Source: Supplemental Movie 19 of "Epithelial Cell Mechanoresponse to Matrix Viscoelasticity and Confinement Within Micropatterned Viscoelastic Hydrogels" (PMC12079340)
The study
The authors make polyacrylamide hydrogels that are soft (about 0.3 kPa) or stiff (about 3 kPa), and either elastic or viscoelastic. They coat them with fibronectin, uniformly or as narrow printed lines, and compare how single MCF-10A human breast epithelial cells spread, adhere and migrate on them.

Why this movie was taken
It is one of four movies, one per gel type, following focal adhesions in living cells confined to fibronectin lines. Here the gel is the stiff elastic one, micropatterned with lines about 5 µm wide. A single cell expresses talin-GFP (CellLight, BacMam 2.0), which marks focal adhesions. Single panel, shown in inverted grey, so dark means more talin-GFP signal; the fibronectin line itself is not shown. 100× objective, one image every 50 s for 30 min, clock in mm:ss. Scale bar 10 µm.

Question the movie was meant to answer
Where are talin-GFP adhesions in a cell confined to a line on this gel, and do they or the cell's position change over 30 min?

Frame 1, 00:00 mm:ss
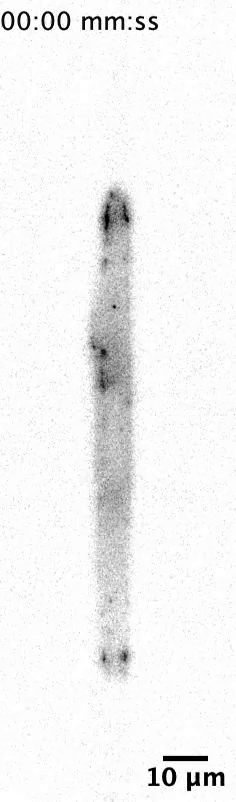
This MCF-10A cell grips its fibronectin line mainly at its two ends, as expected for a cell pulling along its own length. Its integrins bind fibronectin outside, and talin links their tails to actin inside. In other cells, myosin pulling on that actin stretches talin, exposes vinculin-binding sites and strengthens the adhesion, provided the substrate resists. A roughly 3 kPa elastic gel stores this load rather than relaxing it, so adhesions here can probably mature. The movie tests whether they persist, turn over or shift as the cell holds or changes position.

The line has forced the cell into a strip about 110 µm long and only about 8 µm wide. Talin is densest at one rounded tip, in paired streaks along both side margins and aligned with the cell axis, which suggests tension along the line. The opposite tip carries just two smaller, fainter spots, so the cell is already asymmetric, but one frame cannot say which end leads. A third talin cluster lies along one flank where the mid-body bulges slightly; it could be side adhesions or talin-GFP accumulated inside the cell. The diffuse signal between is probably unbound cytosolic talin, varying with cell thickness.

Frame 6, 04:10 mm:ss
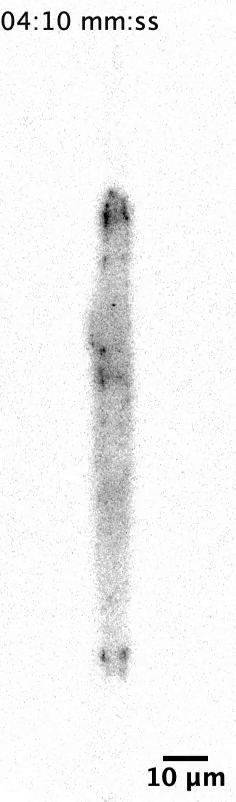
The cell holds its place on the line for these four minutes, with traction and anchorage probably close to balanced. The densely talin-loaded tip keeps its paired marginal streaks, and the opposite tip keeps its two spots. Neither end advances or retracts appreciably, so there is still no leading end. In other migrating cells, nascent adhesions often dissolve within a minute or two, so these persistent end sites are probably matured adhesions under load. Individual talin molecules can still exchange within such stable sites. The slight overall dimming may be bleaching, so it does not show talin release.

The mid-body cluster also stays put. Its axis-aligned streak remains at the flank, which favours a side adhesion over drifting intracellular talin, without proving it. A faint band running from this streak across the cell becomes somewhat longer, suggesting modest local talin rearrangement, perhaps along a transverse actin bundle.

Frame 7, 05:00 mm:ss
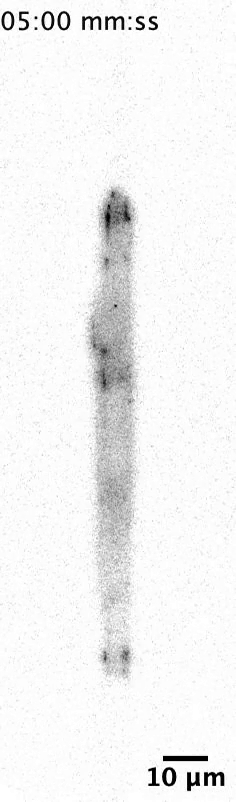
The cell stays anchored over these 50 seconds, with no net advance or retraction at either end. Its end adhesions, flank streak and internal spot all shift sideways together by a small amount, which fits stage drift rather than migration.

At the talin-rich tip, both marginal adhesions keep their place and axial orientation. One looks slimmer, with a faint tail pointing toward the cell body. That could be talin collecting along the inward-pulling actin bundle, but a slight focus change would also sharpen it, so I would not call it growth yet. The weaker adhesion just behind it and the pair at the opposite end also persist, consistent with slow turnover of whole sites.

The mid-body flank streak remains, but the talin beside it now looks like a broader, hazier patch than a band. That weakens the earlier suggestion of a transverse actin bundle; talin near the membrane or in thicker cytoplasm is equally possible.

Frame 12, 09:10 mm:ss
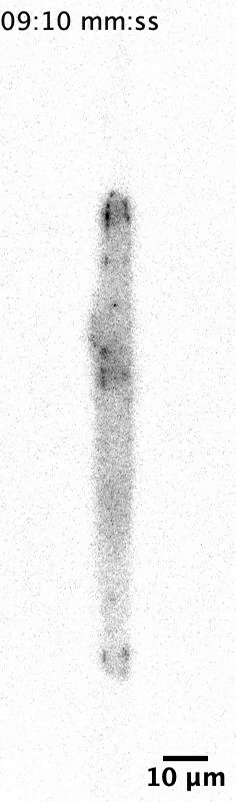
The weakly attached end starts to lose clustered talin while the cell still holds its full length. Both sites there stay in place, but their signal above the surrounding cytosol falls by roughly a third between 05:00 and 09:10, even after allowing for the dimming of the whole cell. Bleaching alone should lower site and cytosol together, so these two adhesions are probably losing talin faster than they regain it; a slight local focus change could add to the effect. Neither end advances or retracts clearly, so the remaining bonds still carry whatever load the cell applies.

At the talin-rich tip, the two marginal adhesions keep their spacing and axial orientation. The inward tail noted at 05:00 does not develop into clear growth. One marginal adhesion keeps nearly all its talin relative to the cytosol, while the inner half of the other loses some, so disassembly is not confined to one end but is stronger at the weak one. The smaller adhesion behind the tip persists.

At mid-body, the compact spot stays distinct and the flank streak changes little against the cytosol. The streak looks less distinct mainly because the talin haze beside it increases slightly.

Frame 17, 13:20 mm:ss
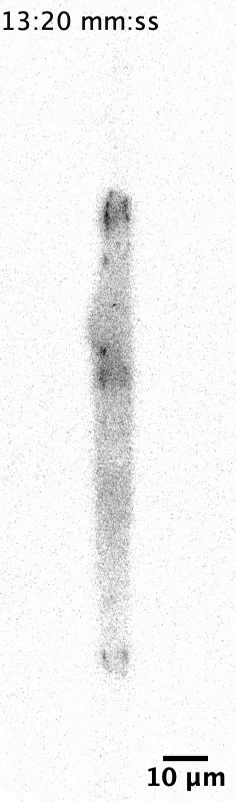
The weakly attached end begins to give way at its very edge. The end of the cell beyond the two talin sites holds until about 11:40, then draws in by roughly 0.7 µm by 13:20, while the sites themselves stay at the margins. One of these sites continues to lose talin relative to the cytosol; the other has levelled off at about half its early value. This is more than bleaching should cause, since the cytosolic pool dims less. Adhesion weakening before the edge withdraws would fit a loss of anchorage under steady actomyosin tension, although tension is not measured and the shift is still small.

The talin-rich tip keeps its two marginal adhesions in place and axial, though paler, and no leading end has appeared there.

At mid-body, the compact spot tipward of the flank streak stays distinct. The streak keeps its talin relative to the cytosol but stands out less because the haze beside it, across the cell, has become denser. That haze could be talin in thicker cytoplasm or near the membrane. The tiny dot nearer the tip stays fixed, but it is too small and round to identify as an adhesion.

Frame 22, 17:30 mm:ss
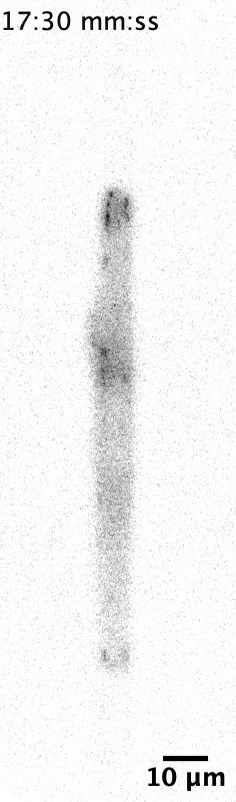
The cell draws in further at its weakly attached end while it rearranges one anchor at the strong tip. The edge of the weak end withdraws by roughly another 0.7 µm, about 1.3 µm since 11:40. Its two talin sites have not moved yet, so the strip of cell beyond them narrows first. One of these sites keeps losing talin relative to the cytosol, which probably leaves that margin the weaker anchor.

At the talin-rich tip, both marginal adhesions persist, but talin shifts within one of them. Its inner part thins while its tipward part strengthens, so the densest point lies about 3 µm nearer the tip by 15:50. The two parts are separate maxima, which suggests loss at one and recruitment at the other rather than sliding of a single site. This places fresh clustering close to the tip, without an advance of the tip itself. Talin along the other marginal adhesion looks more beaded at some time points, but this adhesion stays put.

At mid-body, the flank streak is distinct at 14:10 and then varies in contrast, and the compact spot is less sharply bounded at 17:30 though it was crisp 50 seconds earlier. Averaged over neighbouring time points, both hold their talin relative to the cytosol, so this flicker is probably noise or focus.

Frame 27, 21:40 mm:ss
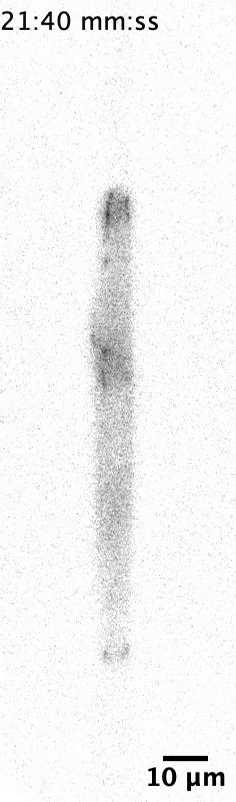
The weakly attached end is now clearly retracting. Its edge withdraws by about 1.6 µm in these four minutes, close to 3 µm since 11:40, and the strip of cell beyond the two talin sites has narrowed markedly. Dimming cannot account for this, because the edge is judged against the neighbouring cytosol, which dims with it. The site that has lost more talin then starts to move: from about 19:10 it slips toward the cell body, roughly 0.9 µm by 21:40, while its partner shifts by less than half a micrometre. This order, with talin loss, then edge withdrawal, then slip, fits an anchor that weakens until shared actomyosin tension can move it. The talin-rich tip and the mid-body spot have not moved with it, so this is not stage drift.

At the strong tip, both marginal adhesions remain axial, and one keeps its talin concentrated in its tipward part. At mid-body, the flank streak is clear at 18:20 and 19:10, then softens, and the compact spot tipward of it persists. The haze beside them spreads slightly toward the strong tip, perhaps because thicker cytoplasm shifts that way.

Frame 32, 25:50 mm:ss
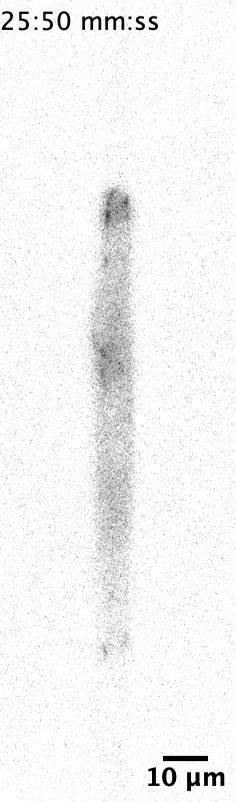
The weakly attached end keeps retracting, and now both of its anchors slip inward. The edge moves in by a further 1.3 µm or so. The site that was already moving slides about 2 µm toward the cell body between 21:40 and 25:50, and its partner, which joins at about 22:30, about 1 µm, so the pair sits obliquely across the line. The talin-rich tip does not move with them, so the cell has shortened from one end. In HT1080 cells, experimentally weakened focal adhesions slide inward when local actomyosin contraction rises, and some talin and integrin loss precedes the slide [PMC11217342]. The same order is seen here, but myosin and force are not shown. Growing traction could instead drag the gel inward with the sites still attached, or talin could be lost distally and recruited proximally; gel displacement is not shown here. One end giving way without clear advance at the other is not yet migration.

The strong tip keeps its marginal adhesions, and talin in one of them concentrates further in its tipward part. The mid-body spot stays in place and distinct. The flank streak also stays in place but has become weaker relative to the cytosol since about 19:10, as has the haze beside it, so some talin may be leaving that region.

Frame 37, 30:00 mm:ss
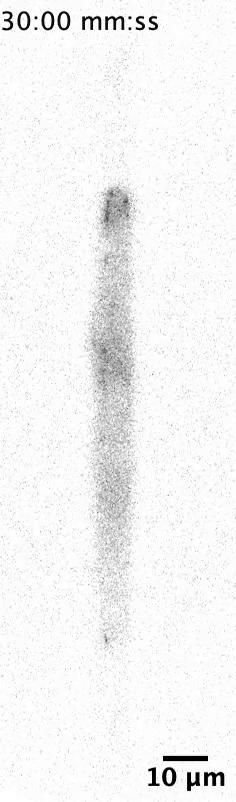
The weakly attached end gives way further, now in a clear sequence. One of its two talin sites slides another micrometre or more toward the cell body and fades into the cytosolic signal by about 28:20. The other holds nearly still until then and slides about 2 µm toward the cell body by 30:00, bringing the end inward with it. Losing one anchor would put more actomyosin load on its partner, whose integrin bonds could then break and re-form progressively closer in, though noise may hide a weak remnant of the lost site. A slide of this speed makes talin loss and recruitment in place less likely, but recoil or drag of the gel remains possible.

The talin-rich tip keeps its axial marginal adhesions. Its edge lies perhaps 1 µm further out than at 09:10, which only regains a slight early withdrawal, so it has made no clear net advance. The haze along the line beyond it is no protrusion: similar faint signal lies along the line beyond both ends and was there from the start. The mid-body sites soften but stay in place. Over 30 minutes, then, the strong end stays anchored while the edge of the weak end retracts by about 6 µm. In Dictyostelium, rear retraction can break symmetry and start migration, with protrusion following [PMC5863766]; here this is a shortening that could precede migration toward the strong tip, but is not itself migration.

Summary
This MCF-10A cell spans its fibronectin line as a strip about 110 µm long, with talin-GFP densest at one tip, weaker at the other and clustered at mid-body. Talin links fibronectin-bound integrins to actin, so these sites probably carry actomyosin tension into the gel, although force is not measured here. Until about 11:40 the cell holds its length. Its signal dims overall, probably by bleaching, but the two sites at the weak end lose more than the cytosol does, about half of their clustered talin by 09:10 to 13:20.

The weakly attached end then yields. Its edge starts to draw in at about 12:30 and has retracted nearly 3 µm by 21:40. One talin site slips inward from about 19:10 and the other from about 22:30. The first is lost from view by about 28:20, and the other ends roughly 4 µm inward of its starting position by 30:00, when the edge has retracted by about 6 µm. The talin-rich tip stays put, so the cell shortens from one end, probably because the weaker anchorage fails first under shared tension. It has not migrated, since no clear net advance occurs at the other tip.

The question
The movie answers partly. Talin-GFP adhesions sit mainly at the two ends, along the side margins and aligned with the line, with further possible adhesions at the mid-body flank (00:00, 05:00). The talin-rich tip keeps its position and marginal adhesions throughout, though talin in one of them shifts about 3 µm tipward, mainly around 15:50. The opposite pair loses talin first, then slips, and is reduced to one displaced site at 30:00. The cell therefore keeps its place overall but shortens by about 6 µm at one end. Comparison with cytosolic talin separates much of the talin loss from bleaching, but not from a local focus change. The line and gel displacement are not shown, and one cell cannot reveal what stiffness or elasticity contributes.

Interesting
1. The end with less talin loses talin further and only then retracts: its sites weaken from about 05:00, its edge withdraws from about 12:30 and the sites slip from about 19:10. Talin loss might predict the future rear several minutes ahead. The order is clear here, but the prediction rests on one cell. Score talin relative to cytosol at both ends against later retraction in many cells, and add traction force microscopy with beads in the gel.

2. One anchor slides and disappears from view before its partner slides fastest (about 28:20 to 30:00). Load transfer could explain this, with moderate to low confidence because noise may hide a remnant. Laser-ablate one site of a pair and watch the other, using a talin tension sensor and faster imaging.

3. Talin moves within one strong-tip adhesion toward the tip while the weak end retracts. This could be ordinary turnover or an early sign that the strong tip will become the front. Confidence is low, since the tip does not clearly advance. Longer imaging with an actin marker would distinguish these. The faint signal along the line beyond the cell is less telling: it lies beyond both ends from the first frame, so it is more likely background from the printed strip than protrusion.

